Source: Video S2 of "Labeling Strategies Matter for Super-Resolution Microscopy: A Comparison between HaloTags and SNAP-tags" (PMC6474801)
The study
The authors compare two self-labeling protein tags, HaloTag and SNAP-tag, which bind organic dyes covalently, in confocal and STED super-resolution imaging of HeLa cells and Drosophila tissue.

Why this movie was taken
It tests the tags in live, dissected Drosophila egg chambers. The endogenous kinase aPKC, which lies subapically in the follicle epithelium around the egg chamber, carries both tags (Halo-SNAP-aPKC). One sample was labeled through SNAP (left panels), another through Halo (right panels), with a far-red dye: JF646 according to the main text, SiR according to the video caption. Colour appears to be a false-colour intensity scale for this single dye. Top and bottom rows show the same recordings at two display settings: top adjusted for the Halo sample, bottom for the SNAP sample; brightness should not be compared between rows. Five STED frames were summed per image (9.53 s each), with slight blurring. The printed clock runs from 00:00 to 02:42 min. Scale bar 1000 nm.

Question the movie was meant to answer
How does the labeled aPKC signal look with each tag under repeated STED imaging, and how does it behave over time?

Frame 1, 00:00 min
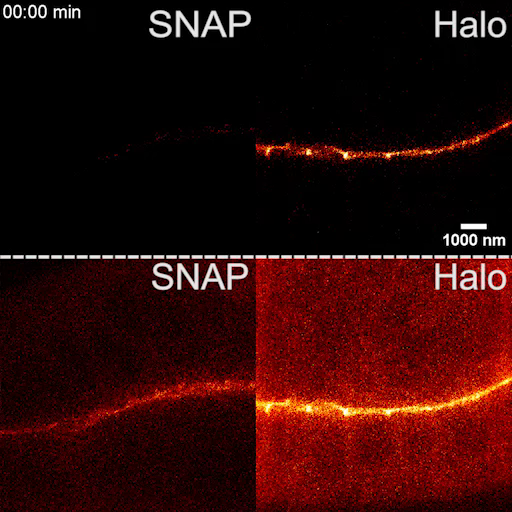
The follicle epithelium is a single cell layer wrapped around the germline, with its apical surfaces facing inward. In other work, aPKC acts there with Par-6, Cdc42 and Crumbs, phosphorylating Lgl and Bazooka to keep basolateral proteins out of the apical domain and position the junctions (PMC2885938, PMC6703713). Because endogenous aPKC carries both tags, SNAP and Halo report the same kinase population, though in separate samples. The experiment asks how well each tag's dye reveals this pool and whether the signal survives repeated STED exposure.

At the start, aPKC is polarised in both samples, concentrated in a narrow, gently curved band where the apical cortex should lie. The field spans only about 10 µm, so probably one or two cells. In the Halo sample the band is continuous, with brighter foci roughly 1.5 µm apart; these seem too close to mark only cell-cell contacts, so some may be aPKC clusters, membrane folds or groups of microvilli, which cover the follicle cell apex (PMC6703713). Between the second and third foci the band broadens, and an upper strand arches down to meet the third focus, so the apical surface may be ruffled or tilted.

SNAP-labelled aPKC looks sparse and far dimmer at the setting matched to Halo, but that setting hides weak signal. At the sensitive setting its band is continuous, about a third as bright as Halo's, and made of two overlapping strands toward its dim end. Weaker labelling or dye emission probably explains this better than less aPKC. Halo's stronger haze on both sides could be cytoplasmic aPKC, unbound dye or out-of-focus light.

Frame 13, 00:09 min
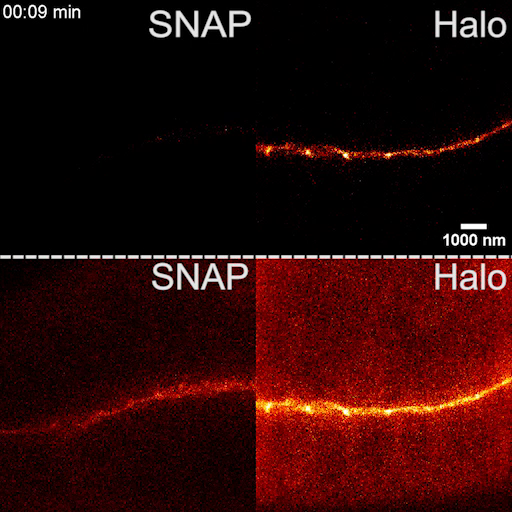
The apical aPKC domain holds its organisation over these 9 s. In the Halo sample, the four strongest foci reappear at almost the same places along the cortex in this separate exposure, so they are real accumulations rather than photon noise or freely diffusing molecules. They could be anchored aPKC/Par-6 clusters or stable membrane folds. Single kinase molecules might still exchange in and out, since a steady focus says nothing about turnover inside it. The broadened, split stretch also persists, with only fine changes in its outline, perhaps small cortical movements.

SNAP-labelled aPKC keeps its curved apical band but looks slightly dimmer, and the haze around the Halo band also falls a little. Bleaching by the STED exposure is the likeliest cause, because signal drops without the cortex changing shape, but one interval cannot exclude a slight focus shift. Nothing here suggests loss of polarity.

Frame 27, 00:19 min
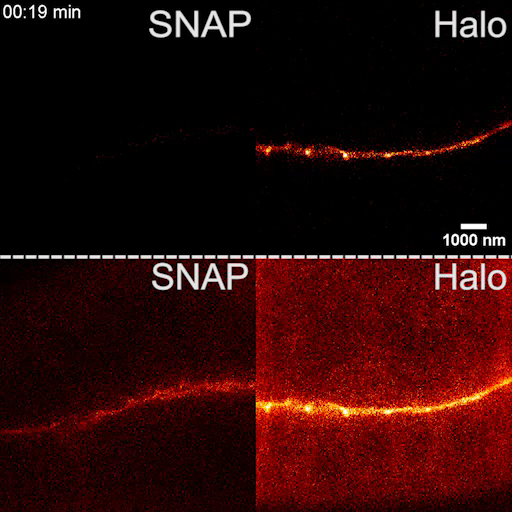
The follicle cells keep aPKC at the apical cortex with the same layout, now over about 19 s. The four strong Halo foci hold their positions in a third exposure, which favours anchored clusters, microvillar groups or stable membrane folds over drifting vesicles. Weaker accumulations look less constant: one on the rising part of the band spreads into a longer streak but stays at its place, while another, about 1.5 µm beyond the fourth strong focus, stands out a little more. This could be small-scale rearrangement of aPKC, but with so few photons per spot, counting noise could do the same.

SNAP-labelled aPKC fades further at the matched setting, and its brightest speck does not recur, yet the band keeps its course. At the sensitive setting this second drop is only a few per cent. The Halo haze also dips slightly. A second drop without a change in cortical shape strengthens the case for dye bleaching over loss of aPKC from the cortex, though slow focus drift remains possible.

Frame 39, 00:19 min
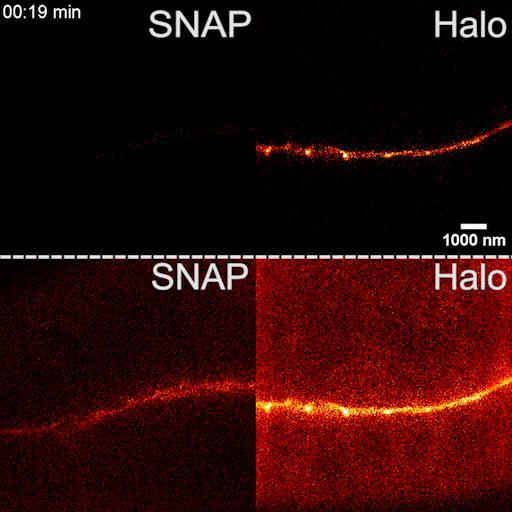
No new moment of the follicle cells' life is shown here: the clock still reads 00:19, and aPKC appears in the same pattern down to the single-pixel speckle in both samples, so this is the same summed STED exposure held on screen. Independent exposures would differ in photon noise even if the cortex were perfectly still.

The unchanged Halo foci and the equally dim SNAP band therefore add nothing to the evidence for anchored aPKC clusters, and they do not mean that bleaching has paused. The case for a stable apical domain still rests on three separate exposures over about 19 s. Whether the weaker accumulations really rearrange, and whether the SNAP signal keeps falling, can only be judged from the next exposure.

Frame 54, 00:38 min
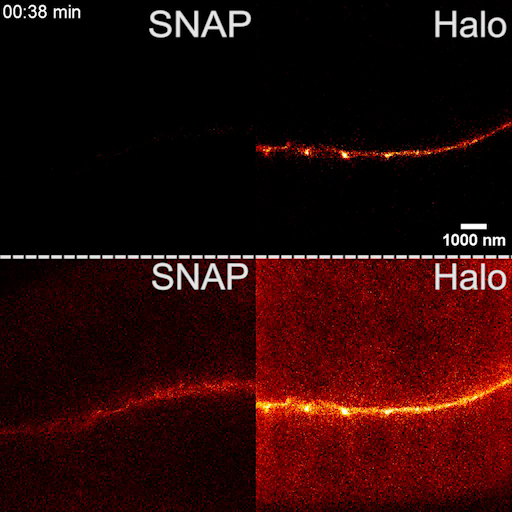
The follicle cells keep aPKC confined to the apical cortex through two more exposures, so the domain has now been stable for about 38 s. Three of the four strong Halo foci stay bright and in place, while the one nearest the edge of the field weakens without moving appreciably. This still favours anchored clusters or lasting membrane folds, with bleaching, slight defocus or some aPKC loss able to dim one of them. The weaker accumulation about 1.5 µm beyond the fourth focus is still faintly present at 00:28. By 00:38 it no longer stands out, and another spot about 1.15 µm beyond the fourth does, so aPKC may occupy two weak sites there, each near the noise limit.

In the broadened stretch, the upper edge of the split becomes fainter, perhaps because the apical membrane shifts slightly through the thin optical section. Nearer the first focus, the upper strand ends in a short upright tip.

SNAP-labelled aPKC is now barely detectable at the matched setting, but that setting exaggerates the change. At the sensitive setting its band keeps its course and about four fifths of its starting signal, as expected if bleaching continues while polarity holds. Halo's band also loses signal, by 10–25% depending on the setting, and stays readable because it started brighter.

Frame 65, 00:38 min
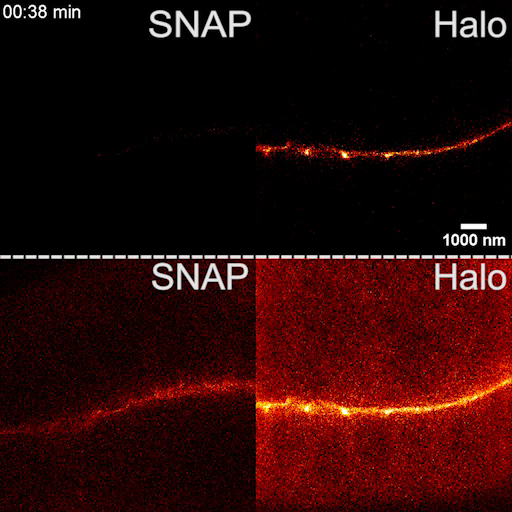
The follicle cells are not seen at any later moment here. The clock stays at 00:38, and aPKC keeps the same fine speckle along both bands, so this is the same summed STED exposure held on screen. The faintest SNAP-labelled stretch looks slightly thinner at the matched setting, but this comes from video encoding and does not show further bleaching or aPKC leaving the cortex.

The evidence for a stable apical domain therefore still rests on five exposures over about 38 s. The next one can test the Halo focus that weakened near the edge of the field. If it brightens again, slight defocus or counting noise becomes more likely. If it keeps fading while its neighbours hold, local loss of aPKC becomes more plausible, whereas bleaching should dim all the foci and the band between them together.

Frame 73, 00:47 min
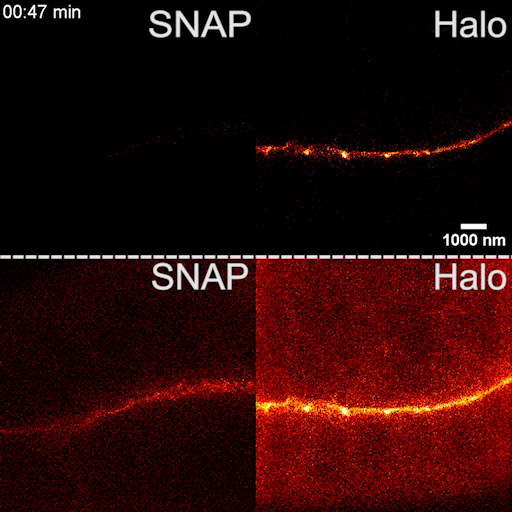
The follicle cells hold aPKC at the apical cortex through a sixth exposure. In the Halo sample the four strong foci keep their places, and the one near the edge of the field is no weaker than before, if anything slightly brighter. That argues against progressive local loss of aPKC and favours defocus or counting noise for its earlier dip.

The fifth accumulation about 1.5 µm beyond the fourth focus stands out again, at the place it held up to 00:28, while the nearer spot seen at 00:38 is weaker. Recurrence at one place suggests a weak anchored cluster or membrane fold near the detection limit rather than chance counts. The upper edge of the split stretch is also clearer again, as expected if the apical membrane shifts slightly within the thin optical section.

SNAP-labelled aPKC is a little fainter at the matched setting but essentially unchanged since 00:38 at the sensitive one. Its band keeps its course, so slow bleaching with intact polarity still fits.

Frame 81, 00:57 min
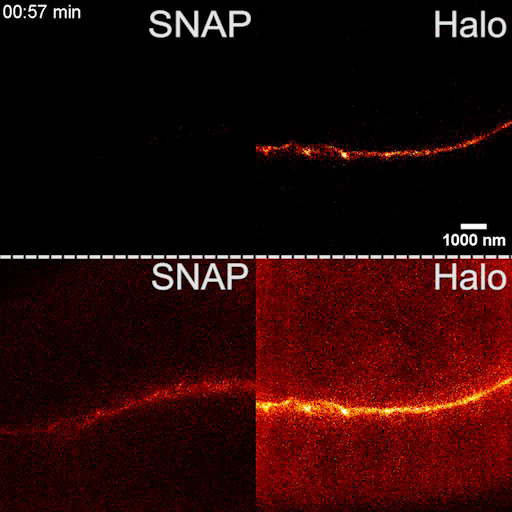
The follicle cells keep aPKC along the same apical course, but the fine shape of the domain shifts over these 10 s. In the Halo sample, the upper strand of the split stretch still comes down to the third focus, as it has since the start, but its upper edge lies slightly higher, making the arch more obvious, while the second focus stays on the lower strand. Nearer the first focus, the short upright tip now leans out as a slanting strand toward the second. A ruffle or fold of aPKC-bearing apical membrane, moving slightly through the optical section, would explain this better than clusters alone.

The third focus remains bright and in place, but the fourth dims and the fifth blends into a short streak. Bleaching alone would not pick out single foci, so slight defocus, counting noise or local spreading of aPKC are all possible.

SNAP-labelled aPKC is almost lost at the matched setting, yet keeps about 80% of its starting signal at the sensitive one. There, the two overlapping strands at its dimmer end are easier to tell apart than in the previous exposures. They could be another small ruffle or two layers of membrane.

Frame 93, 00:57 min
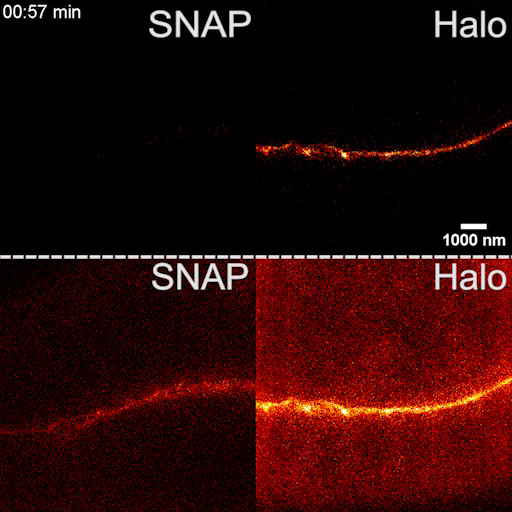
The follicle cells are not seen at a later moment here. The clock stays at 00:57, and aPKC keeps the same arch, foci and short streak in the Halo sample, so this is the same summed exposure held on screen. The slightly crisper grain around both bands is video encoding, not aPKC redistributing or more dye bleaching.

The evidence for a stable apical domain therefore remains seven exposures over about 57 s. The two SNAP-labelled strands are still there, but this adds nothing beyond their appearance in earlier exposures. They could be a ruffle or, as I did not consider before, the subapical edges of two neighbouring cells meeting at a contact. If they later shift relative to each other, a contact or fold that is moving becomes more likely. In the Halo sample, the slanting tip near the first focus needs the same test before it can be called cortical movement.

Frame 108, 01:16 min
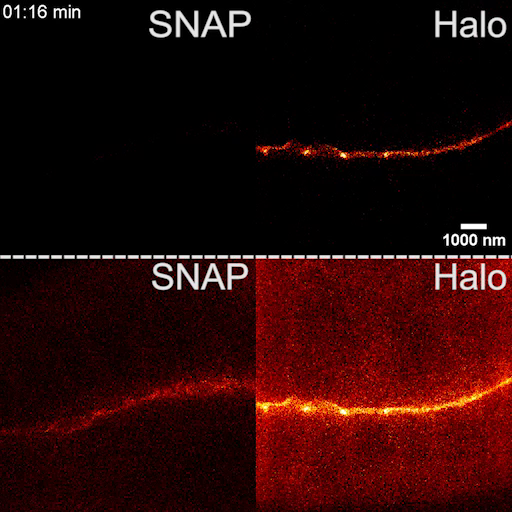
The follicle cells keep aPKC in the same apical domain through two more exposures, nine over about 76 s. In the Halo sample the fourth focus is distinct again in both, so its dip at 00:57 was probably defocus or counting noise rather than aPKC spreading away. All four foci stand out as compact spots, supporting anchored clusters or lasting folds. They have also crept together along the band by nearly 0.1 µm since the start, keeping their spacing. The fifth accumulation returns about 1.5 µm beyond the fourth at 01:06, then is lost in the band at 01:16.

The arch is more diffuse at 01:06 and still meets the third focus in both exposures, so two layers of aPKC-bearing membrane may lie there. The slanting strand near the first focus also persists, which makes a brief fluctuation at 00:57 less likely.

SNAP-labelled aPKC is nearly invisible at the matched setting but keeps about three quarters of its signal at the sensitive one, as continued bleaching with intact polarity predicts. The two overlapping strands at its dim end recur in both exposures and are clear at 01:16, so a real doubling of aPKC-bearing membrane there is likely.

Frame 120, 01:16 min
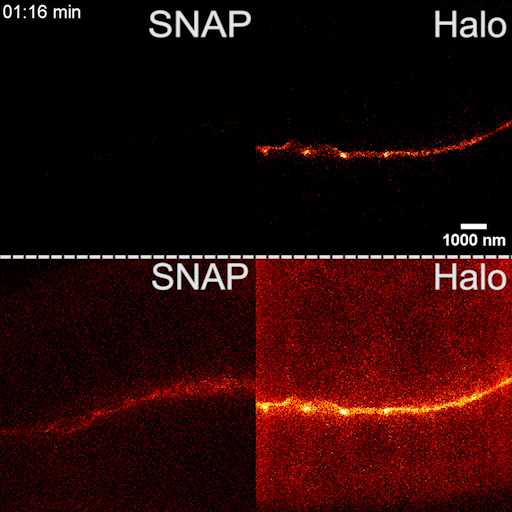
The follicle cells are not seen at a later moment here. The clock stays at 01:16, and aPKC keeps the same four compact foci, the same faint upper edge of the split stretch and the same speckle in the Halo sample, so this is the same summed exposure held on screen. The few specks that sharpen along the SNAP-labelled band at the matched setting come from video encoding, not from aPKC returning to the cortex or dye recovering.

The case for a stable apical domain therefore stays at nine exposures over about 76 s. Holding this exposure cannot show whether the foci are anchored aPKC clusters or membrane folds. Later exposures could help if the band bends: foci that keep their spacing and move with it would be attached to the apical cortex, though either structure could do that.

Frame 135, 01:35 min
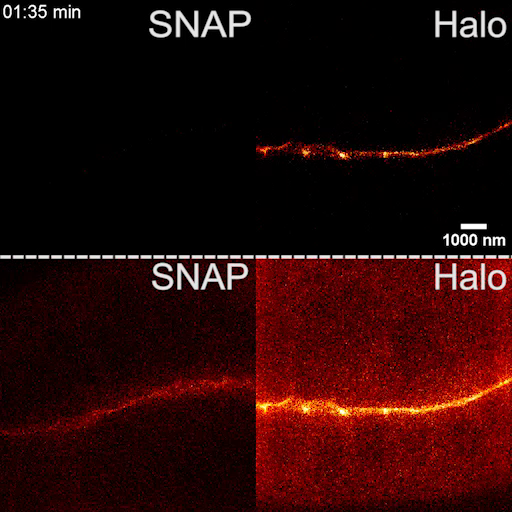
The follicle cells keep aPKC in a stable apical domain through two more exposures, now eleven over about 95 s. In the Halo sample the four foci keep their spacing within about 0.1 µm, while the whole set continues to creep along the band, now about 0.12 µm from where it began. They behave as features carried together by the cortex or tissue, either clusters or folds, rather than as independent spots.

The arch is clear at 01:25 and more diffuse at 01:35, meeting the third focus both times. Two lasting layers of aPKC-bearing membrane, coming in and out of clear view through slight focus or cortical shifts, would explain this. Beyond the fourth focus, aPKC is weakly raised at both sites at 01:25, about 1.1 and 1.6 µm away. At 01:35 only the nearer one stands out, as a streak.

SNAP-labelled aPKC is practically gone at the matched setting but holds about 73% of its starting signal at the sensitive one. Its two strands are still visible at 01:25, then blend into one broader line at 01:35. Poor resolution in a single exposure could do this, so the doubling is not excluded.

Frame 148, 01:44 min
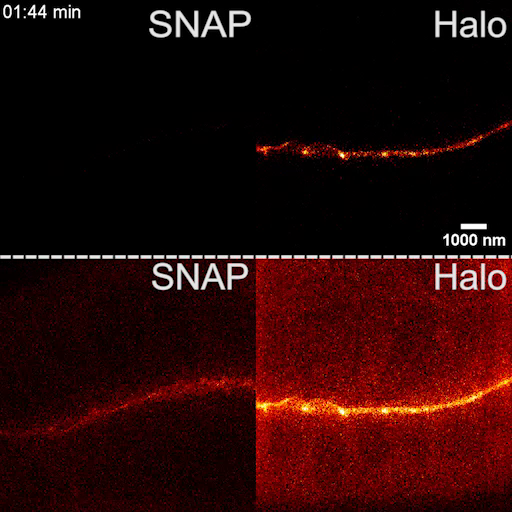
The follicle cells keep aPKC at the apical cortex through a twelfth exposure, now over about 104 s. In the Halo sample the four foci hold their spacing again. The arch once more meets the band at the third focus, with a dimmer gap beneath it. Its presence there in every exposure fits two lasting layers of aPKC-bearing membrane, seen better or worse with slight focus or cortical shifts, rather than a ruffle forming anew each time.

A compact fifth accumulation stands out about 1.1 µm beyond the fourth, where the streak lay at 01:35 and a weaker peak at 01:25. The accumulation about 1.6 µm away, clearer in the first minute, is now the fainter of the two. This looks more like two neighbouring weak sites that change in brightness than one cluster at a fixed place, though a cluster moving from one to the other is not excluded.

SNAP-labelled aPKC is close to its 01:35 level at the sensitive setting. Near its dim end the line is sharper, and a short upper piece again overlaps a lower strand, so the doubling had probably only been poorly resolved. Bleaching still best explains the long decline, with small focus changes adding variation between exposures.

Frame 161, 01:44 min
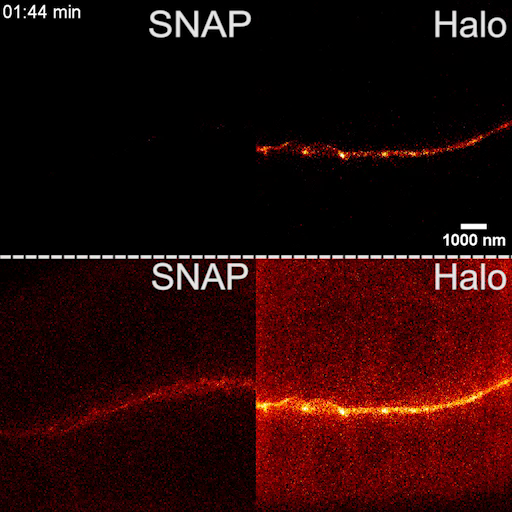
The follicle cells are not seen at a later moment here. The clock stays at 01:44, and aPKC keeps the same four foci, arch and compact fifth accumulation in the Halo sample, so this is the same summed exposure held on screen. At the matched setting the SNAP-labelled band thins to a few specks while its course at the sensitive setting is unchanged; this is video encoding, not bleaching or aPKC leaving the cortex.

The evidence for a stable apical domain stays at twelve exposures over about 104 s. The next exposure can test the fifth accumulation: another appearance about 1.1 µm beyond the fourth focus, after 01:35 and 01:44, would favour a real cluster or fold at that site, whereas a new position would favour a mobile cluster or counting noise. The overlapping SNAP-labelled strands need the same check before they are read as the shape of the cortex.

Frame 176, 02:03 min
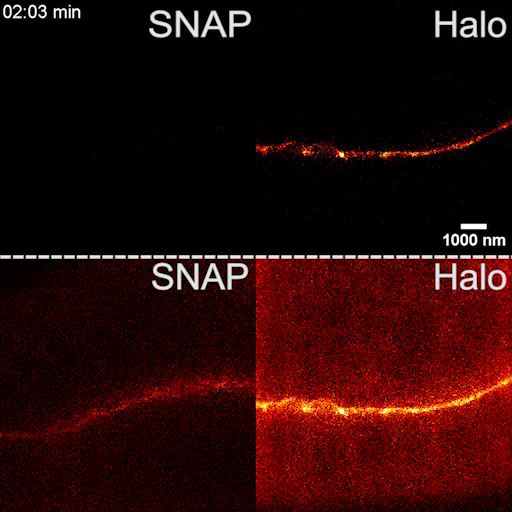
The follicle cells hold aPKC in the same apical domain through two more exposures, now fourteen over about 123 s. In the Halo sample, the fifth accumulation passes the test I set. It lies about 1.1 µm beyond the fourth focus at both 01:54 and 02:03, as it did at 01:35 and 01:44. A cluster or membrane fold that has lasted at least 28 s at this site is now more likely than noise or a freely moving cluster.

The arch still meets the band at the third focus, and the slanting strand near the first focus persists, so a lasting fold or double layer of aPKC-bearing membrane remains the better reading. By 02:03 the second and fourth foci are grainier and less compact while the third stays sharp. Defocus or low photon counts could explain this without aPKC dispersing.

SNAP-labelled aPKC changes shape. Its two strands merge into one faint line, while the dim end of the band has sunk by about 0.1–0.2 µm since the start and the rest has risen by about 0.1 µm. Opposite movements in one field cannot be simple sideways drift. The cortex may be bending, perhaps where two cells meet, or a tilted surface may be moving through focus.

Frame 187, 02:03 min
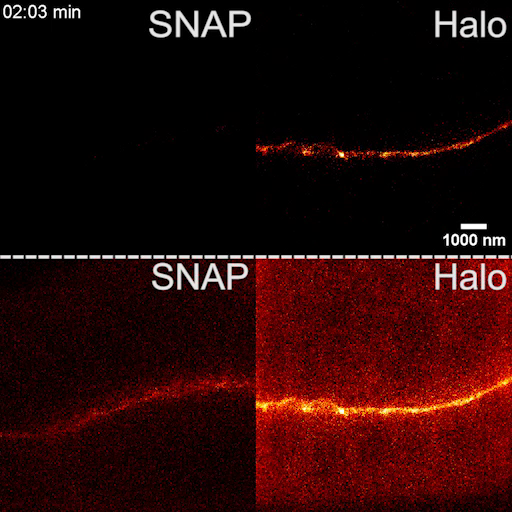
The follicle cells are not seen at a later moment here. The clock stays at 02:03, and aPKC keeps the same sharp third focus, grainy second and fourth foci, and arch in the Halo sample, so this is the same summed exposure held on screen. The slightly crisper grain around both bands is video encoding, not aPKC redistributing or dye recovering.

The evidence for a stable apical domain stays at fourteen exposures over about 123 s, and the peak about 1.1 µm beyond the fourth focus gains no support from being held. The next exposure can test the second and fourth foci. If they become compact again in place, defocus or low photon counts explain their grainy look. If they stay spread while the third remains sharp, local loosening of aPKC clusters or flattening of membrane folds becomes more plausible, since bleaching would dim a focus without spreading it.

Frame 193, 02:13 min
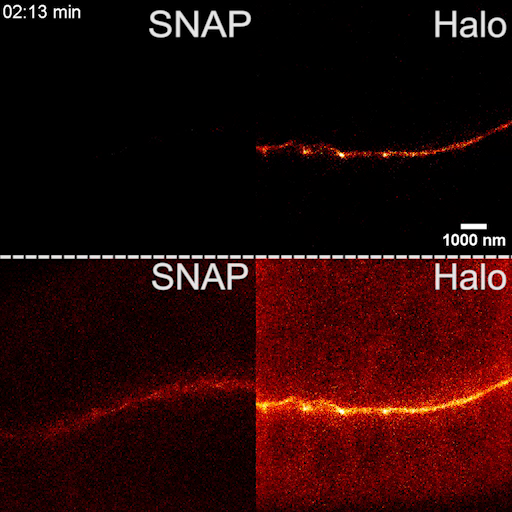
The follicle cells keep aPKC in the same apical domain through a fifteenth exposure, now over about 133 s. In the Halo sample, the second and fourth foci are compact again, so their grainy look at 02:03 was probably defocus or low photon counts, not clusters loosening or folds flattening. The return does not tell clusters from folds, but whatever holds aPKC at these sites outlasts the exposure-to-exposure variation. The set has now crept about 0.13 µm along the band from its starting place.

The arch again meets the band at the third focus, with a dimmer gap beneath it, further supporting two lasting layers of aPKC-bearing membrane. The fifth accumulation about 1.1 µm beyond the fourth focus remains, streaked but nearly twice as bright as the band around it, in a fifth successive exposure.

SNAP-labelled aPKC stays almost absent at the matched setting. At the sensitive setting its dim end continues to sink away from the line of the rest, so its course is changing slowly, while the signal holds at about 69% of the start. Cortical shape is shifting without visible loss of polarity.

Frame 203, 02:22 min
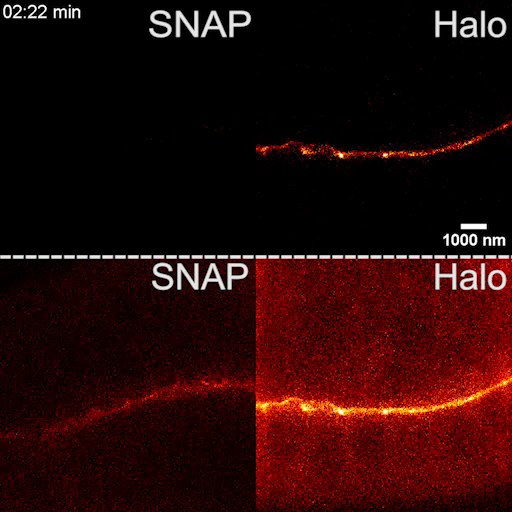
The follicle cells keep aPKC in the same apical domain through a sixteenth exposure, now over about 142 s. In the Halo sample, the third and fourth foci stay compact, while the second becomes a short streak at its old site. It has recovered from a similar loss of sharpness before, so defocus or low photon counts remain likelier than a cluster dispersing.

The arch still slopes down to the third focus, but the gap beneath it is largely filled by diffuse signal. This fits two layers of aPKC-bearing membrane that are poorly resolved in this exposure, without showing that they have merged. Nearer the first focus, the slanting strand now curves over toward the second, so the upper layer reaches farther along the band than at the start. The peak about 1.1 µm beyond the fourth focus remains, supporting a lasting but minor aPKC accumulation there.

SNAP-labelled aPKC is down to a few faint specks at the matched setting, yet at the sensitive setting about two thirds of its starting signal remains. Its course is changing: the dim end now sits lower and meets the rest of the band at a step. Lost dye signal still explains the fading better than lost polarity.

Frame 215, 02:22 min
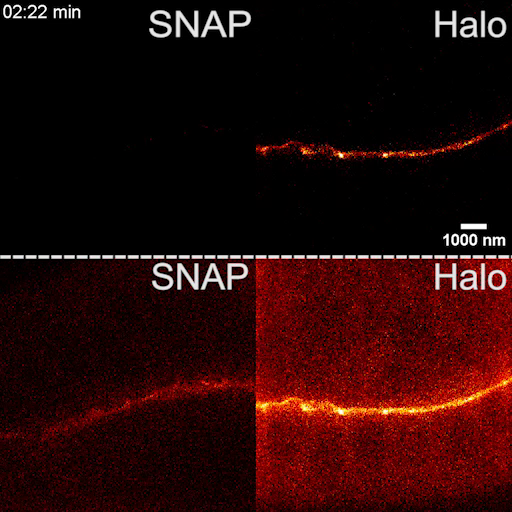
The follicle cells are not seen at a later moment here. The clock stays at 02:22, and aPKC keeps the same compact third and fourth foci, streaked second focus and partly filled arch in the Halo sample, so this is the same summed exposure held on screen. The few SNAP specks that shift or sharpen at the matched setting come from video encoding, not from aPKC moving along the cortex or dye recovering.

The evidence for a stable apical domain stays at sixteen exposures over about 142 s. The remaining exposures can test two points. If the second focus becomes compact again in place, as it did at 02:13, its streak was probably defocus or low photon counts. If the gap beneath the arch reopens, the two layers of aPKC-bearing membrane were only poorly resolved here; if it stays filled, they may have moved closer together or tilted.

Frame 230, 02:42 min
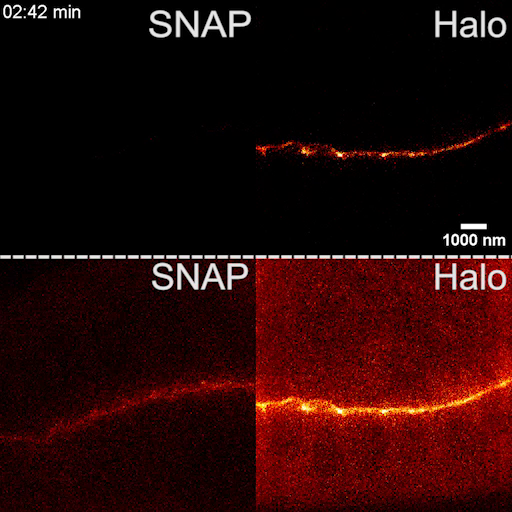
The follicle cells end the recording with aPKC still confined to the apical cortex, after eighteen exposures over about 162 s. In the Halo sample, the second focus is compact again at 02:32 and still distinct at 02:42, so its streak was probably defocus or low photon counts. The gap beneath the arch partly reopens, which favours two layers of aPKC-bearing membrane that were poorly resolved, though they could also have briefly moved closer together. The fifth accumulation is compact again about 1.1 µm beyond the fourth focus, and all the foci have crept about 0.18 µm along the band since the start. Whether these sites are clusters or folds stays unresolved, as does aPKC turnover within them.

SNAP-labelled aPKC is almost absent at the matched setting, but at the sensitive setting it keeps nearly two thirds of its starting signal. Its dim end now lies about 0.25 µm lower than at the start, and up to 0.4 µm at a sharp step where the two strands once overlapped. This gradual, one-way change suggests a cortex deforming near a contact or fold, or a tilted surface slowly moving through focus.

Both tags therefore report a lasting polarity domain, but Halo keeps its substructure readable. SNAP starts weaker, and its fading does not by itself show much faster fractional bleaching.

